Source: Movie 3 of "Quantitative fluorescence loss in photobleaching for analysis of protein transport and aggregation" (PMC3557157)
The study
The authors develop ways to analyse FLIP, in which a small region of a living cell is bleached repeatedly while fluorescence is imaged between bleaches. One method fits a stretched exponential decay to every pixel.

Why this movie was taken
It maps the analysis of one FLIP experiment on a living McArdle RH7777 cell expressing eGFP in cytoplasm and nucleus, at about 35 °C. A circular region 30 pixels wide in the cytoplasm was bleached repeatedly; it is not outlined in the frames shown. Colours are not raw fluorescence: they give the rate coefficient calculated from the fit, i.e. how fast fluorescence is being lost at that pixel at that time. Dark blue is low, yellow-white high (FIRE colour table). Pixels with too little decay can be left out of the fit. Single panel, one frame per 2.6 s, clock printed (2.60 to 387.40 s). No scale bar; the paper gives about 0.055 µm per pixel for such data, but the movie may be rescaled.

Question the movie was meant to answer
Does the rate of eGFP fluorescence loss differ between places in the cell, and does it change with time?

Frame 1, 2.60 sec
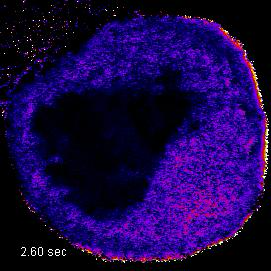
This is a living McArdle RH7777 cell, a rat hepatoma line, filled with eGFP, an inert protein of about 27 kDa with no known binding partners here. In other cells, free eGFP crosses the cytoplasm within seconds, slowed mainly by crowding and organelles, but passes through nuclear pores passively and much more slowly. Repeated bleaching at one cytoplasmic spot makes that spot a sink: each region loses fluorescence only as fast as its eGFP can reach the sink and be replaced by bleached molecules. The map shows this fractional loss rate, not the amount of eGFP.

At 2.6 s the cytoplasm is already draining while a large, irregular central compartment, probably the nucleus, has a rate near zero. That low rate does not mean eGFP is absent; nuclear molecules have probably barely begun to exchange through the pores, although some pixels may have been left out of the fit. Loss is fastest in the broad cytoplasm on one side of this compartment, presumably around the bleached spot, and slower in cytoplasm on the far side, so mixing is not instantaneous. The step at the compartment's border suggests a barrier. The extreme rates along the cell rim probably reflect dim or moving edges, not faster transport.

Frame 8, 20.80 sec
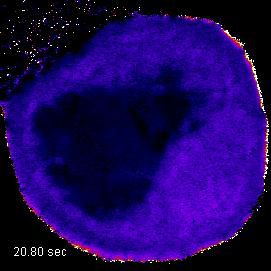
Over these 18 s the cytoplasm moves toward draining as one connected pool. The highest loss rates in the broad cytoplasm, near the sink, fall mostly within the first 10 s or so, while the thin cytoplasm on the far side becomes more even and its rate rises slightly. The likely cause is diffusion: eGFP nearest the sink is bleached first, then loss there is slowed by resupply from farther away, as distant regions begin to feel the depletion. The raw-fluorescence movie of this cell agrees: at about 20 s the bleached spot keeps roughly half its eGFP and the far-side cytoplasm nearly 80%. Part of the smoothing comes from the fit, whose rates scatter widely between pixels in the first few seconds.

The probable nucleus rises gradually from near zero to a low but visible rate, still far below the cytoplasm and with its border intact. This delayed start fits eGFP leaking slowly through nuclear pores once the cytoplasm is depleted. Small patches within and along this compartment stay near zero; they may be slowly exchanging structures or poorly fitted pixels, and the map cannot tell which.

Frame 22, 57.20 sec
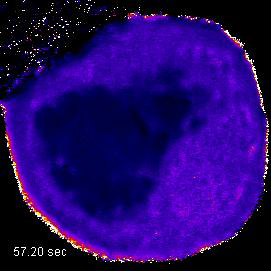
The cytoplasm is settling into draining at nearly one pace, while the probable nucleus still empties much more slowly. Loss rates in the thin far-side cytoplasm rise gently toward those of the broad cytoplasm, which change little, leaving a weak gradient in rate. A shared rate does not mean even mixing: the raw movie shows about 20% of the eGFP left at the bleached spot and about 40% in the far-side cytoplasm at 57 s. Diffusion has probably built a standing slope of concentration toward the sink, which then shrinks as a whole.

The central compartment rises slightly, and most of its near-zero patches fill in, though one narrow slit persists. Those patches therefore look mostly like late starters rather than permanently immobile eGFP. Its interior is also beginning to differ, with some regions edging ahead of others. The sharp step at the border remains, as expected if pore passage is the main limit on exchange. Because each pixel follows a fitted curve, the smoothness of these trends is partly imposed.

The strengthening band along the far-side rim probably reflects the cell edge drawing in slightly there. The small fast streaks in the broad cytoplasm stay in place and lie on slightly eGFP-poor spots, but poor fits cannot be excluded.

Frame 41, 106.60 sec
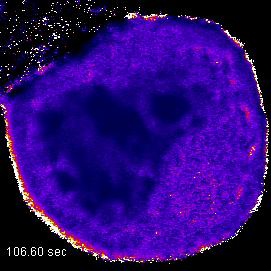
The slow central compartment stops behaving as one uniform pool. A diagonal band, slightly ahead by 57 s, pulls clear from about 80 s and separates lobes that stay low, including a rounded patch at the compartment's edge. In the raw movie of this cell the lobes are where eGFP was most concentrated before bleaching, and the faster bands are where it was sparser. The narrow slit fades into its surroundings, so it was not a lasting immobile region.

Free eGFP diffuses at about 20-87 µm²/s in nuclei of other cells (PMC2660426) and should mix across a nucleus within seconds, so pore leakage alone would not keep such differences for tens of seconds. Slowed exchange of eGFP in the rich lobes could; a model of FLIP in McArdle cells used local hindrance and preferential partitioning for this purpose (PMC5780497). Cytoplasm above or below the nucleus explains the bands poorly, because they began with the same near-zero rate as the lobes. Differences in fitted curve shape also grow with time and could exaggerate the pattern. The border stays sharp beside the broad cytoplasm but softens elsewhere.

The cytoplasm still drains fastest, with its gradient in rate nearly gone. Its growing graininess probably reflects pixel-to-pixel fit differences; the peripheral streaks strengthen in place.

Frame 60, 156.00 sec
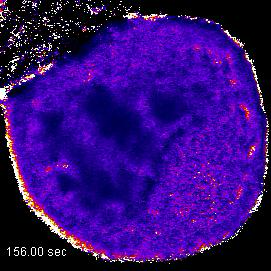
The slow central compartment keeps speeding up, and its faster bands now approach the rate of parts of the surrounding cytoplasm. Convergence is expected when two pools share one sink: once the cytoplasm is strongly depleted, continued leakage from the probable nucleus should increasingly set the pace for both.

The lobes lag, however. The large elongated one and the rounded one shrink at their margins but stay slow. The lag is present in the raw movie too: at about 156 s the eGFP-rich lobes keep some 35-40% of their fluorescence, the bands roughly 15-25% and the cytoplasm only a few percent. So the pattern is not created by the fit alone. The bands do not look like a depletion front moving inward, because they strengthen in place. Nucleoli are an unlikely identity for the lobes, since eGFP is largely excluded from nucleoli in other cells (PMC2660426).

A thin slow strip is now clear along the border with the broad cytoplasm. It began at a nearly cytoplasmic rate and has slowed, as expected where fast-draining cytoplasm and slow nuclear edge overlap in the optical section.

Small fast foci emerge beside the far-side slow patch from about 120-130 s, on an eGFP-poor spot, while the broad cytoplasm grows more speckled. Both probably reflect local fit divergence as signal falls.

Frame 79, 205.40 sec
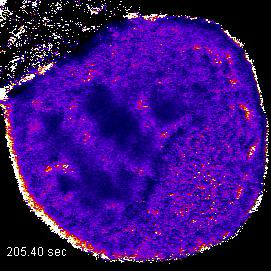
The bands inside the slow central compartment now drain about as fast as the cytoplasm, and small foci within them even faster, while the large elongated lobe stays near its earlier low rate. The foci strengthen gradually in place from about 165-180 s, on spots that were already the fastest parts of the bands. The rounded lobe slowly fills in from its margin, and the thin slow strip by the broad cytoplasm persists.

The raw movie supports the contrast between bands and lobes: at about 205 s the lobes keep roughly 20-27% of their eGFP, the bands about 4-12% and the cytoplasm 2% or less. Pore leakage from one freely mixed nucleus would empty bands and lobes in the same proportion. Slower exchange of eGFP in the rich lobes is therefore probable, though a background cutoff would also make dim bands seem to empty sooner. The isolated foci are less secure: they lie on dim pixels, where a fitted curve with a delayed start is poorly constrained late on.

The cytoplasm's overall rate changes little, though its speckle coarsens and spreads as its signal nears the visible limit. Slow exchange between compartments remains well supported; fast transport at the foci does not.

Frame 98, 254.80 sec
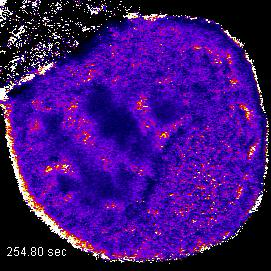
The probable nucleus does not level off with the cytoplasm. Its bands keep accelerating on the map, and patches flanking the elongated lobe now show proportionally faster loss than most of the cytoplasm, whose overall rate hardly changes. If two pools were simply exchanging, the nucleus, fed into the sink through the cytoplasm, should settle at a shared late rate rather than overtake it. The raw movie urges caution: by about 255 s the bands keep only some 2-4% of their eGFP and the cytoplasm under 1%. The excess is therefore mostly a fitted curve followed into nearly empty pixels, where a delayed decay gives a rate that rises without a plateau and any background cutoff steepens it.

The foci brighten steadily and merge into patches without moving, so nothing suggests a travelling depletion front. The elongated lobe stays slow, with only its margins yielding, while the rounded lobe fills in slightly. Both lobes still hold about 13-15% of their eGFP in the raw movie, which probably explains the elongated lobe's smooth texture beside the speckled cytoplasm. The lobe's lag is thus real, but a lag is not proof of binding.

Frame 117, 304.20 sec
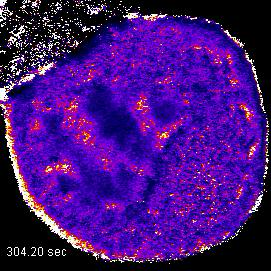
The eGFP pools keep their established order, and no new transport step appears over these 49 s. The bands flanking the elongated lobe gradually continue to accelerate on the map, and their foci broaden into denser patches on the same spots. The elongated lobe stays slow, and the cytoplasm's overall rate hardly changes. The rounded lobe still rises a little, but it stands out more because the band beside it speeds up faster.

The raw movie separates what is left to lose: at about 304 s the lobes keep some 4-6% of their eGFP, while bands and cytoplasm are at or below about 1%, near the limit of what it displays. The widening contrast therefore has two parts. The lobes really are the last regions to empty, which argues against one freely mixed nuclear pool. The very high band rates are mostly fitted curves extended over nearly vanished signal. Because these are fractional rates, fast late patches need not mean many molecules leaving. The early delay remains the better evidence for slow nuclear export; the lobes are losing eGFP too, so their lag does not show trapped protein.

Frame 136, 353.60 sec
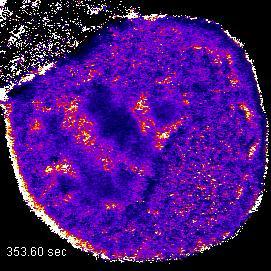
The eGFP pools drain in the same pattern as before, with only a modest further rise in the bands flanking the elongated lobe, whose foci grow a little denser in place. The lobe stays slowest, and its margins barely yield. In a stretched exponential, the rate follows a power of time, so a pixel with a delayed start gains only gradually this late; the slow, fixed-place change matches that better than a new wave of nuclear export. In the raw movie the elongated and rounded lobes hold only about 2-3% of their eGFP by now, and the bands show essentially none.

The cytoplasm's nearly constant fractional rate is what a steady sink draining a settled concentration profile should give. However, eGFP leaking back from a slow nucleus should eventually hold up cytoplasmic loss, and no such slowing is visible. It could hardly have been seen: the raw cytoplasm has been near or below the displayed limit since about 205-255 s, and one smooth curve per pixel cannot capture a late slow phase. The map therefore supports slow exchange early on, but is a weak guide to late nuclear supply.

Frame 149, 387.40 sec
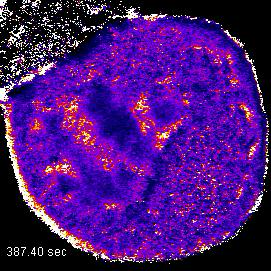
The eGFP pools end the movie draining in the pattern already set. Over these 34 s the flanking bands strengthen only marginally and in place, the elongated lobe stays slowest, and the cytoplasm's fractional rate does not visibly change. No new transport step appears, and the absence of drift or spreading again suits smooth fitted curves flattening late in their course.

Across the whole movie, eGFP loss differs between places and changes with time. The cytoplasm begins with a gradient in rate that fades, as expected for fast diffusion towards the sink, whereas the probable nucleus starts near zero and accelerates, as expected if eGFP leaves slowly through nuclear pores. The raw movie settles part of the later mosaic. The slow lobes are the eGFP-rich parts of the nucleus and empty more slowly than the bands between them, yet they are down to about 1% by the end, so they delay eGFP rather than trap it. The bands' very high late rates fall on pixels with almost no signal left and should not be read as fast transport. An adjacent cell keeps its fluorescence throughout the raw movie, so imaging light alone did not cause the loss.

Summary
The cell's eGFP behaves as linked pools draining toward one repeatedly bleached cytoplasmic sink. At 2.6 s the broad cytoplasm around the bleached spot loses fluorescence fastest; the far cytoplasm is slower, and the central compartment, probably the nucleus, is near zero. By 57 s the gradient in rate has largely faded, although the raw-fluorescence movie of this cell still shows about 20% of the eGFP left at the spot and 40% on the far side: diffusion has set up a standing slope, not an even mix. The compartment has risen only slightly behind a sharp border, which fits slow, passive leakage through nuclear pores.

The compartment then accelerates unevenly, clearly from about 80 s. By 205 s its faster bands match the cytoplasm, and by 255 s patches in them exceed it, while an elongated lobe stays slow. The pattern strengthens in place to 387 s, and the cytoplasm's overall rate changes little. In the raw movie the slow lobes are the eGFP-rich parts of the nucleus and do empty later: at about 205 s they keep roughly 20-27% of their eGFP, the bands 4-12%, the cytoplasm 2% or less. The lag of the lobes is therefore probably real. The bands' overtaking of the cytoplasm is not secure, because little signal is left there to fit.

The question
Yes for place and time, with limits late on. The fitted rate of eGFP loss clearly differs between places and changes with time. At 2.6 s the cytoplasm drains while the probable nucleus hardly does, and at 57 s that contrast remains although cytoplasmic rates have become more even. At 205, 304 and 387 s, parts of the compartment have reached or passed the cytoplasm's rate, but the elongated lobe has not.

The early difference is good evidence for slow exchange between two pools. In the raw movie the upper and thin far-side cytoplasm loses half its eGFP in about 45 s and the nuclear lobes in about 125-140 s, while an unbleached neighbouring cell loses almost none. The lobe-to-band difference suggests slowed exchange inside the nucleus. A model of FLIP in McArdle cells needed both a nuclear membrane barrier and local hindrance or partitioning of GFP (PMC5780497). The late rates are least certain, because every pixel must follow one smooth curve after most signal is gone. Neither movie has a nuclear marker, and the map alone cannot give pore permeability or prove binding.

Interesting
1. The elongated lobe stays slow to 387 s while its flanks accelerate. It holds more eGFP than its flanks from the start, so a nucleolus is unlikely: eGFP is largely excluded from nucleoli in other cells (PMC2660426). It could be a nuclear domain that eGFP prefers or leaves slowly. I am fairly confident of the lag, but not of its cause; it is not permanent retention, since only about 1% remains at the end. A background cutoff may exaggerate the contrast. A DNA and nucleolar marker, z-stacks and FRAP inside the lobe would test this.

2. A thin slow strip is clear along the border with the broad cytoplasm from about 156 s, even though the nuclear side is faster. It starts at a nearly cytoplasmic rate and slows, so it is probably a zone where cytoplasm and nuclear edge overlap in the optical section, its cytoplasmic share emptying first. A perinuclear barrier is less likely. An envelope marker and thinner optical sections would separate these.

3. Fast streaks near the rim of the broad cytoplasm strengthen in place. Most lie on slightly eGFP-poor spots that also empty a little faster in the raw movie, so the fit does not invent them. They could be thin cytoplasm beside organelles that exclude eGFP, such as lipid droplets, or slow local movement. I am fairly sure they are fixed in position, but unsure of their cause. Organelle dyes and an unbleached control movie would test this.

